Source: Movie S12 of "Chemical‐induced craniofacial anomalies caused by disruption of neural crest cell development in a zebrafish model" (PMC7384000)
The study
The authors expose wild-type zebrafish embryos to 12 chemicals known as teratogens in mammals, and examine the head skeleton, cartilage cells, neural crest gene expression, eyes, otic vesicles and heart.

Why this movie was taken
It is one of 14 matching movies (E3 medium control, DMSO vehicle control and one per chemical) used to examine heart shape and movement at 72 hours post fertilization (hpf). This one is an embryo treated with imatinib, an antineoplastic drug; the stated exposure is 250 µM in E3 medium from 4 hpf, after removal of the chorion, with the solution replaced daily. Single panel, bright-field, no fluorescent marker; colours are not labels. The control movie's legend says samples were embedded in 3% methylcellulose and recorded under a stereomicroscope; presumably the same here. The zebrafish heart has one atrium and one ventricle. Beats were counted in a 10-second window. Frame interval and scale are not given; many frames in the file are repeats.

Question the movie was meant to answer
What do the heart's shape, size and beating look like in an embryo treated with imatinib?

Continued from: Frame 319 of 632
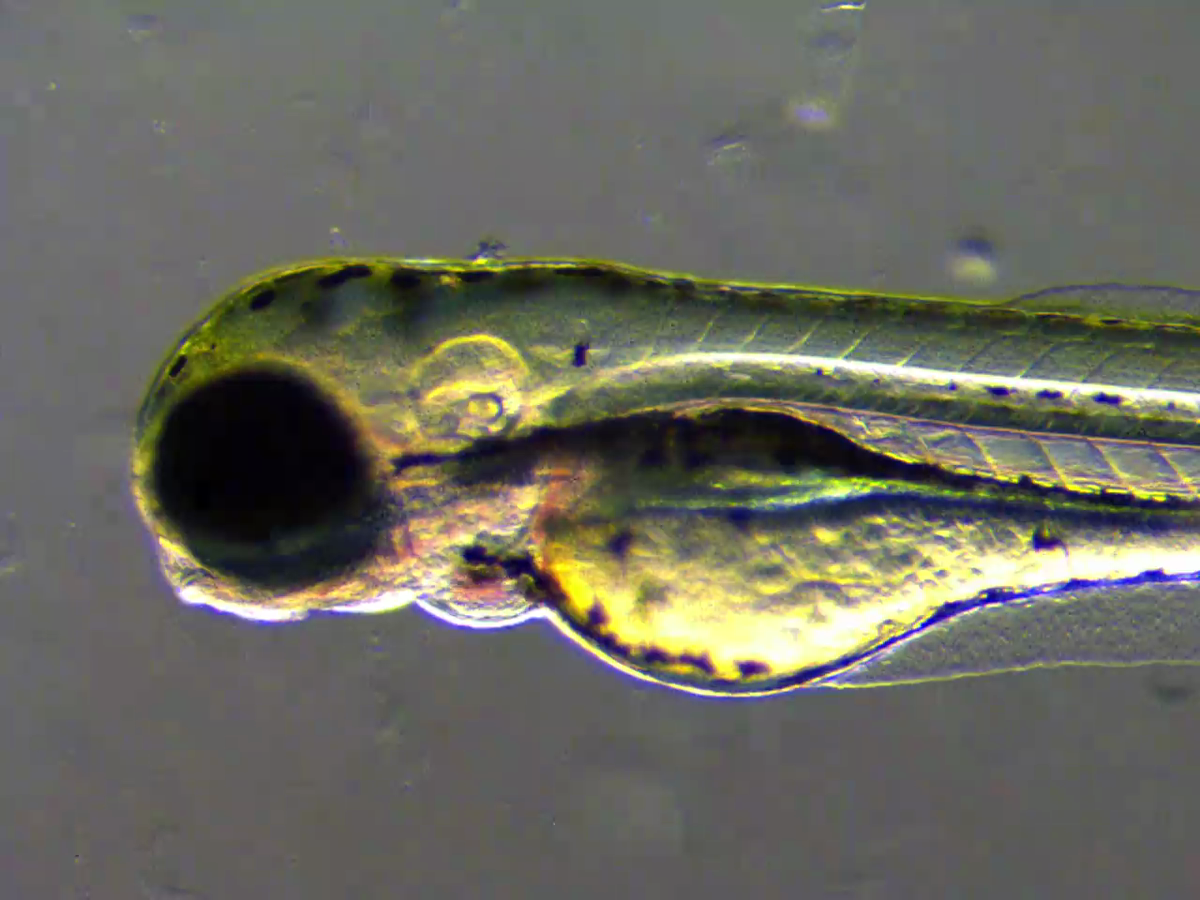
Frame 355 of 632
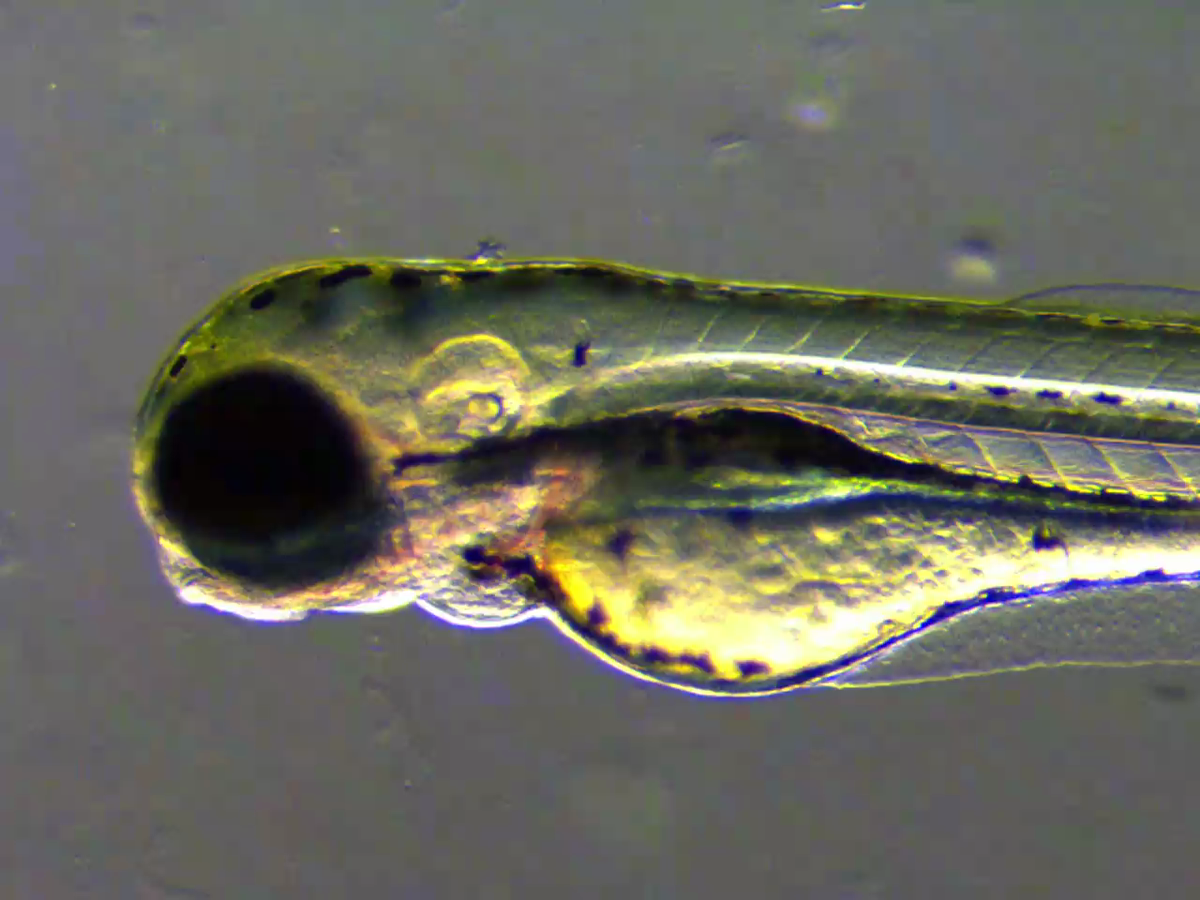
The ventricle ejects the pool it held, refills and ejects again, and is nearly empty at the end. The broad pool shrinks and gives way to pale tissue, a dark patch appears among the melanocytes, and blood then spreads toward the pericardial wall before clearing once more. The two full states lie about 24 frames apart, within the earlier range.

A faint dark trace remains between the melanocytes at the end. It may be the first blood entering through the atrioventricular canal or a little left after ejection; pigment hides which.

The atrial area behind the melanocytes holds far more blood now that the ventricle is pale than when it was full, again fitting an atrium that refills during ventricular ejection. Under imatinib the heart still clears most of its visible blood, and the small, steady pericardium shows no fluid build-up.

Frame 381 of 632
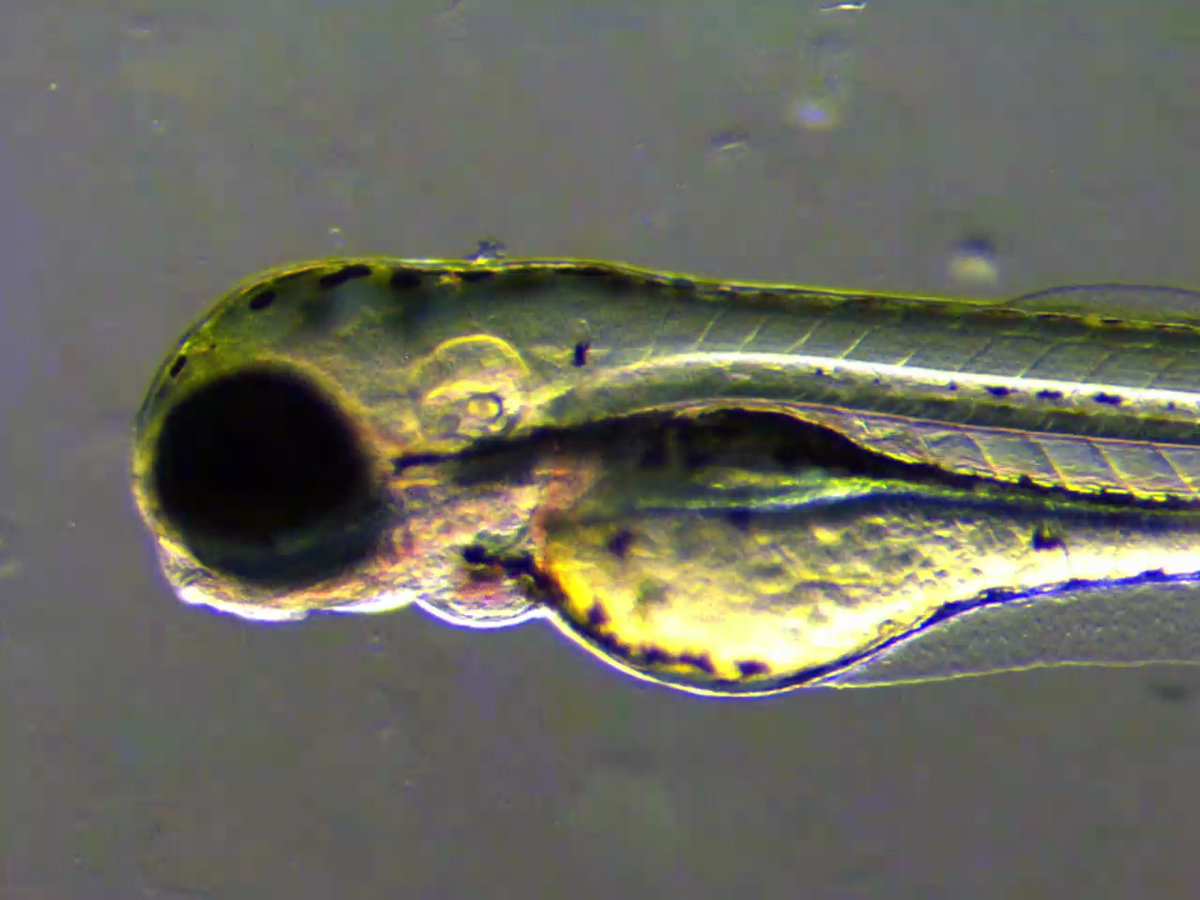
The ventricle runs through one filling and ejection in order, then fills again. From the faint trace, blood gathers as a dark red patch beside the melanocytes, spreads as a pink pool toward the ventral pericardial wall, then clears. The tissue stays pale over successive views until a trace returns and a second broad pool follows. Because that first trace grew into a full pool, I can now settle the earlier doubt: it was most likely early filling through the atrioventricular canal, not leftover blood.

The inlet streak is broad before filling and thinner now that the ventricle is full, as expected if the atrium has just emptied into it. This strengthens the case that atrioventricular coupling persists under imatinib.

The two pools are similar in extent, lie about 20 frames apart with no filling between them, and the pericardium stays small. Filling and ejection are therefore repeatable and the rhythm looks steady, although the unknown frame interval prevents giving a rate.

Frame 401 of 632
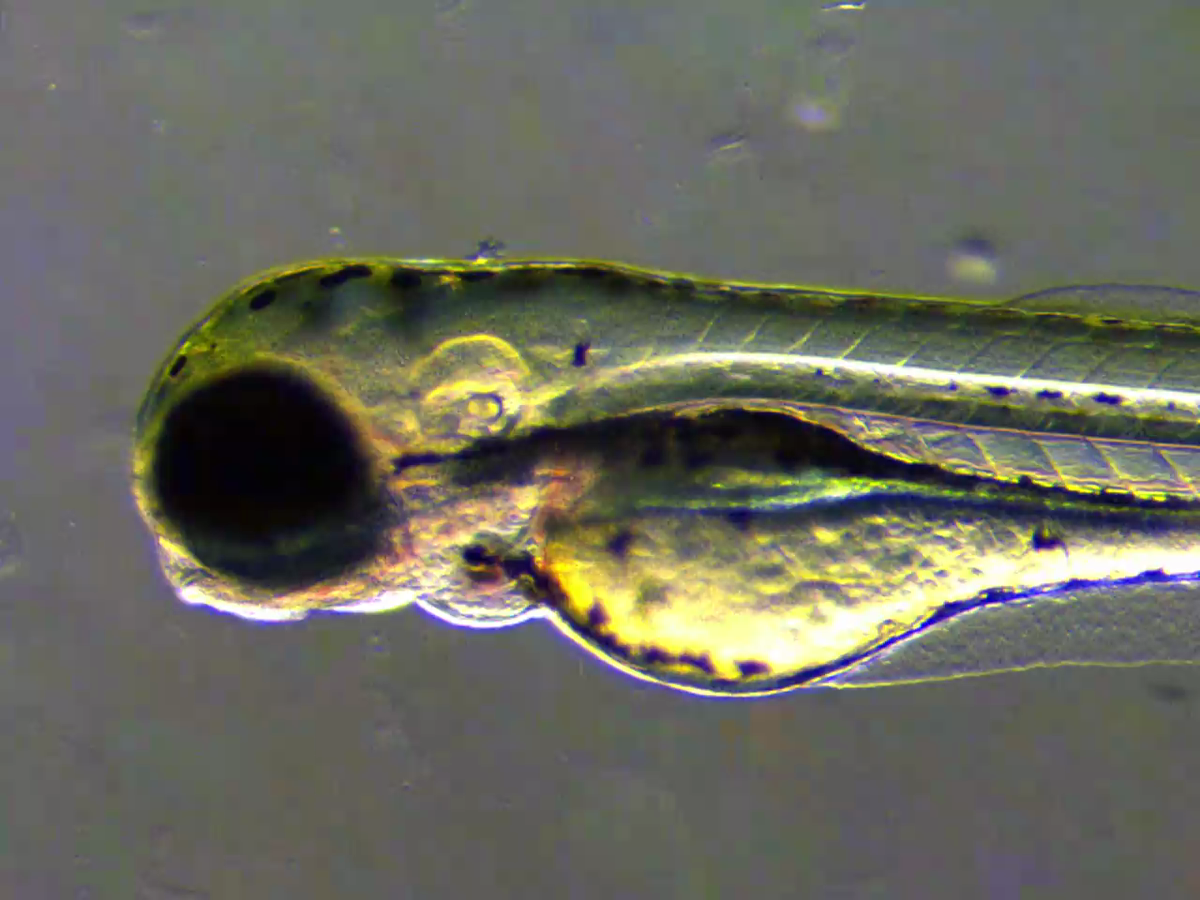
The ventricle ejects its blood, stays empty over several views, and begins to refill, with the two chambers alternating in order. The broad pool draws back from the ventral pericardial wall toward the melanocytes and then clears. As it clears, the inlet streak widens at its lower end beside the yolk and stays wide while the ventricle is pale. It narrows at the step where a dark red patch returns to the ventricle.

This is the closest view yet of the atrium filling during ventricular contraction and then pushing its blood onward, so atrioventricular coupling very probably persists under imatinib. Some of the widening could instead be blood leaking back through the atrioventricular canal, which in other work carries strong reversing flow before its valve has formed (PMC2773122). The direction of flow cannot be seen here.

The final patch resembles the one that grew into a full pool earlier, and its timing with the inlet favours filling. The pericardium remains small.

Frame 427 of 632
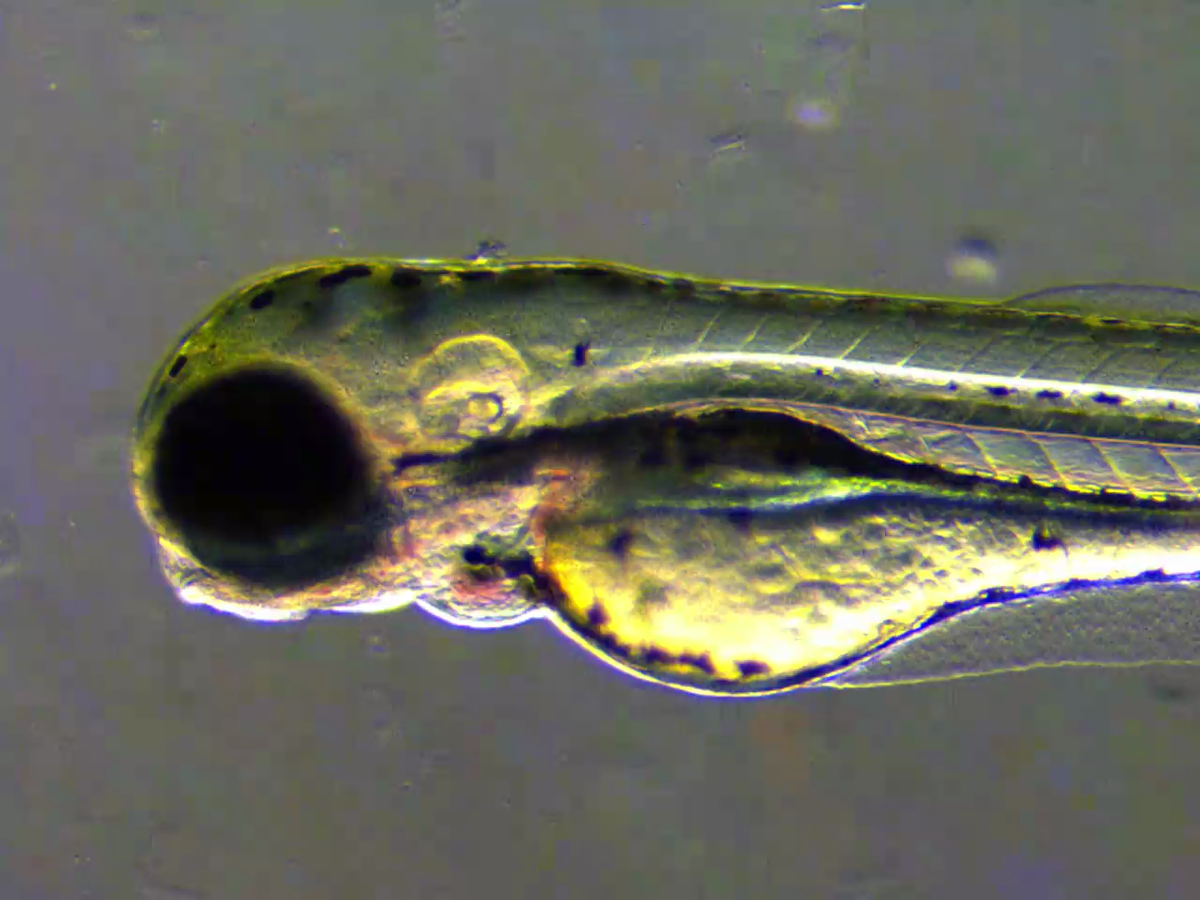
The ventricle completes one filling, ejects, stays empty, then fills again, following the same order twice. The dark red patch left at the end of the last interval grows into a broad pool toward the pericardial wall, confirming it as early filling. That pool shrinks and clears, the tissue stays pale over successive views, and a new patch then spreads into a pool of similar extent.

The inlet streak is broad late in the pale phase and thinner once the ventricle is full, again fitting atrial emptying into a relaxed ventricle.

Patch to patch and pool to pool are each about 20 frames apart, and the previous pool came about 24 frames before the first of these. No extra beat lies between them, so this supports a fairly regular rhythm under imatinib, though the unknown time scale prevents converting it to a rate. The pericardium remains small.

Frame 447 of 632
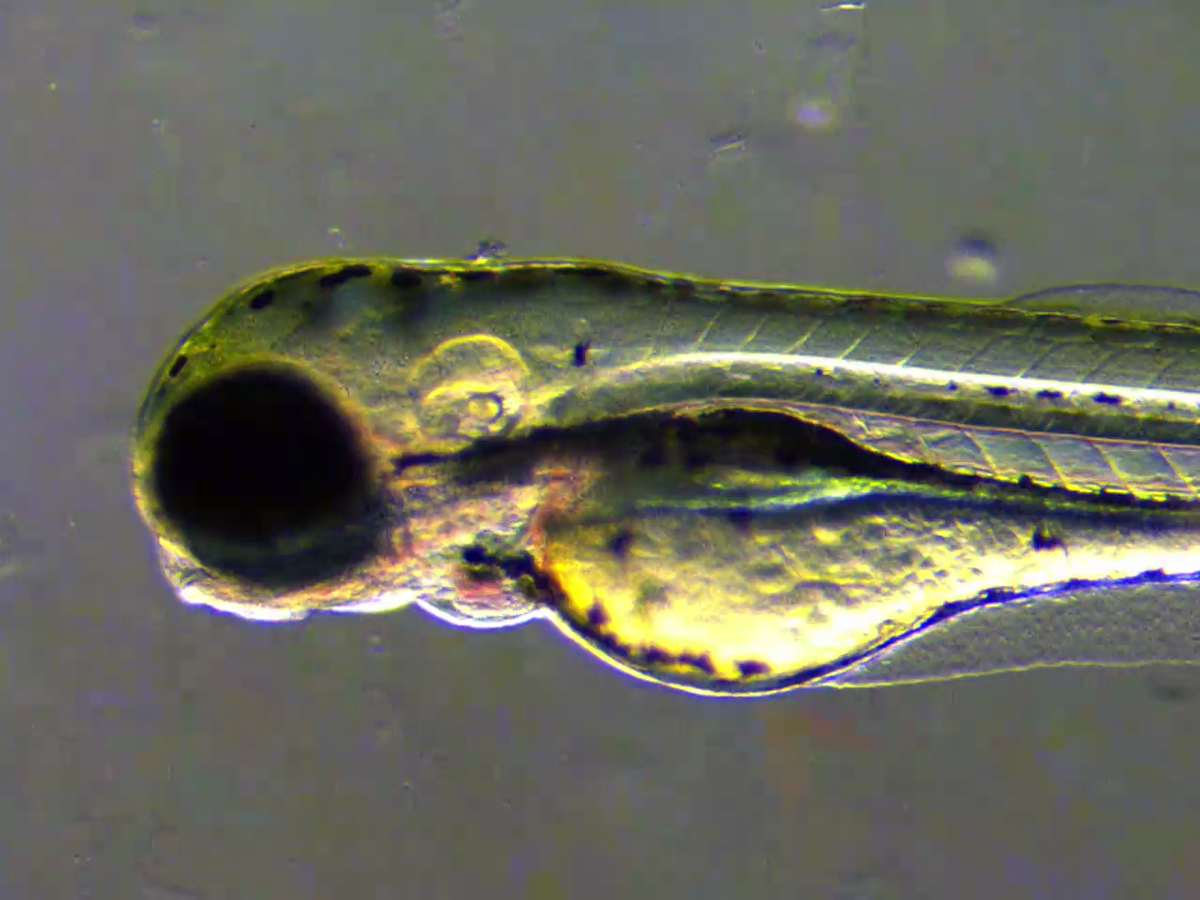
The ventricle completes one full cycle and returns almost to its starting state, so contraction and relaxation still follow each other in the same order under imatinib. The broad pool at the start draws back toward the melanocytes, clears, returns as a small dark trace and then spreads toward the ventral pericardial wall. It stays wide through the last two views, probably because the relaxed muscle holds the atrial blood briefly before the next contraction.

One full state to the next takes about 20 frames, as before, so the case for steady pacemaking holds, still without a rate.

The atrial area behind the melanocytes holds little blood at both ends, as expected when the ventricle is full, but the streak beside the yolk is already stronger at the end, so blood is probably starting to collect at the inlet again. The refilled pool is about as large as before and the pericardium stays small, so neither weakening ejection nor fluid build-up is visible.

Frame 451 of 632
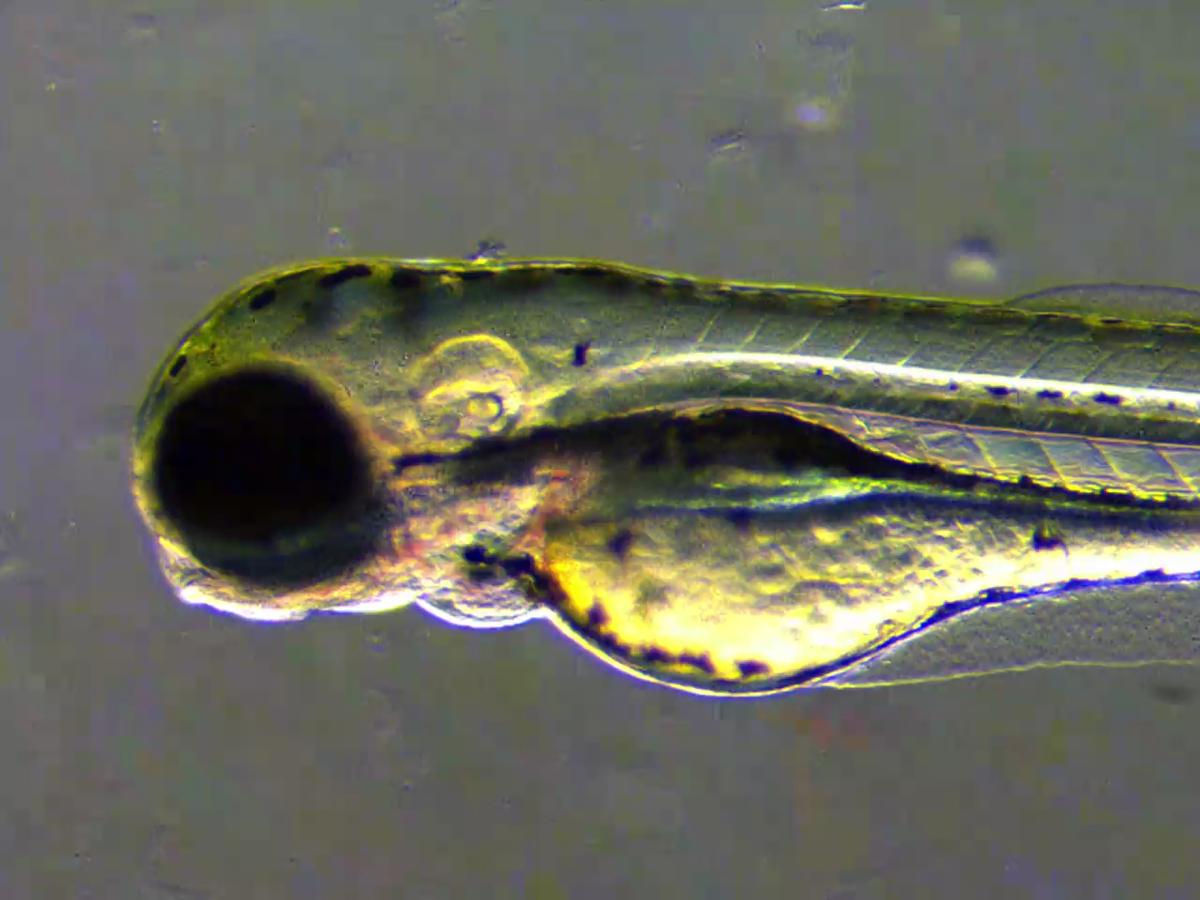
The ventricle contracts and ejects most of its visible blood within four frames, about a fifth of the roughly 20-frame cycle. The pool beneath the melanocytes gives way to pale tissue with only a faint remnant, so the full state held at the end of the last interval was followed by a brisk contraction.

As the ventricle clears, the tissue just behind and below the eye turns slightly redder. This is probably blood sent through the outflow tract into the pharyngeal arch arteries. The same small rise follows ejection on average over the beats so far and fades before the next filling, which supports forward ejection, though individual blood cells cannot be followed.

The atrial area behind the melanocytes gains blood at the same step, so the atrium is already refilling while the ventricle contracts. Some of that gain could be backflow through the atrioventricular canal, which the blood alone cannot rule out. The pericardium remains small, so strong emptying persists under imatinib.

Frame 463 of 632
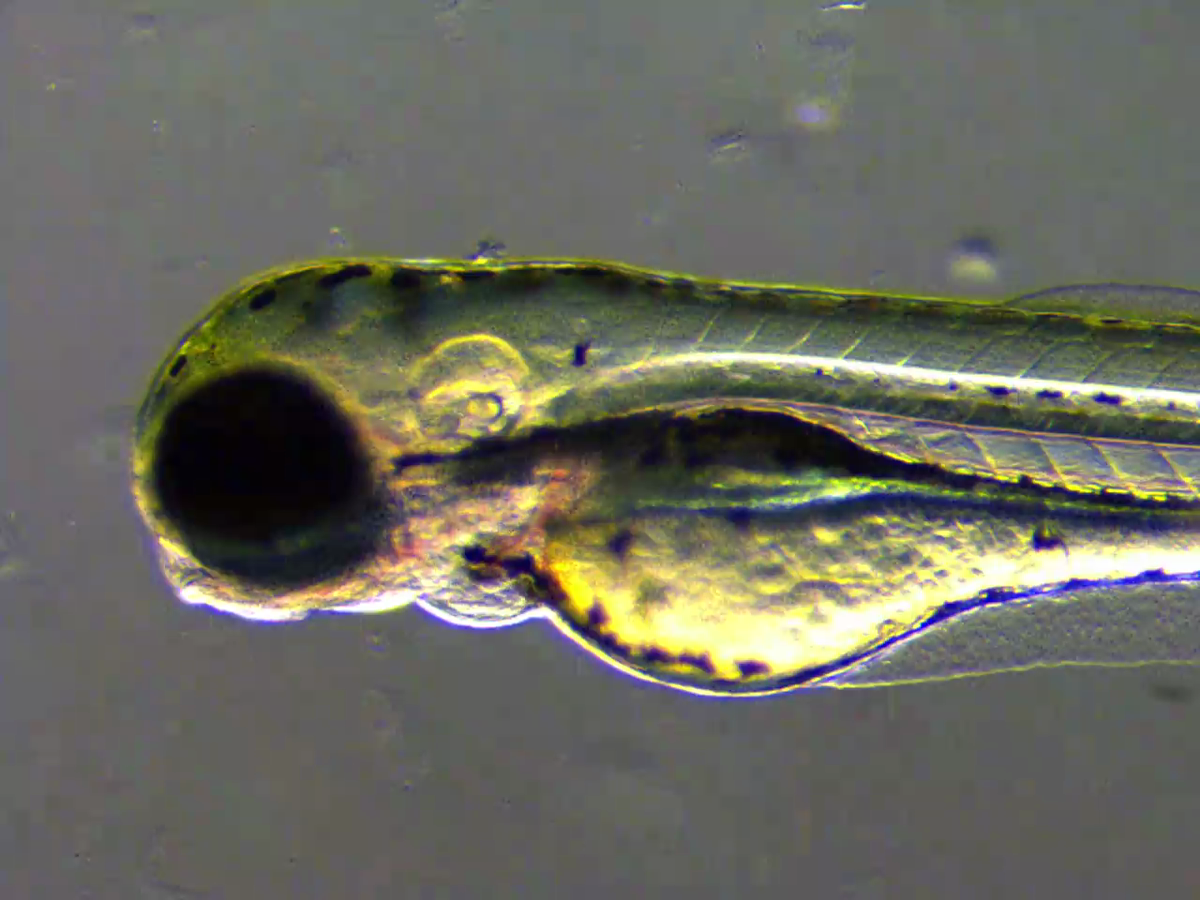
The ventricle finishes clearing, stays nearly empty for most of this interval and is probably just starting to refill at the end. The tissue under the melanocytes remains pale through about frame 461, then a faint dark red trace appears between the pigment cells, like the one that earlier grew into a full pool. No filling occurs in between, so the empty phase takes about 10 to 12 frames, roughly half of the cycle. The muscle is probably finishing contraction and then relaxing while it awaits atrial blood; the blood alone cannot separate the two.

Meanwhile blood moves inward through the inlet: the streak beside the yolk weakens while the atrial area nearer the melanocytes gains blood, which fits the atrium filling from its venous side before it contracts. The redness behind the eye dips and partly returns here, so this single beat adds little to the reading of it as ejected blood. The pericardium remains small, and the trace has not yet spread enough to confirm filling.

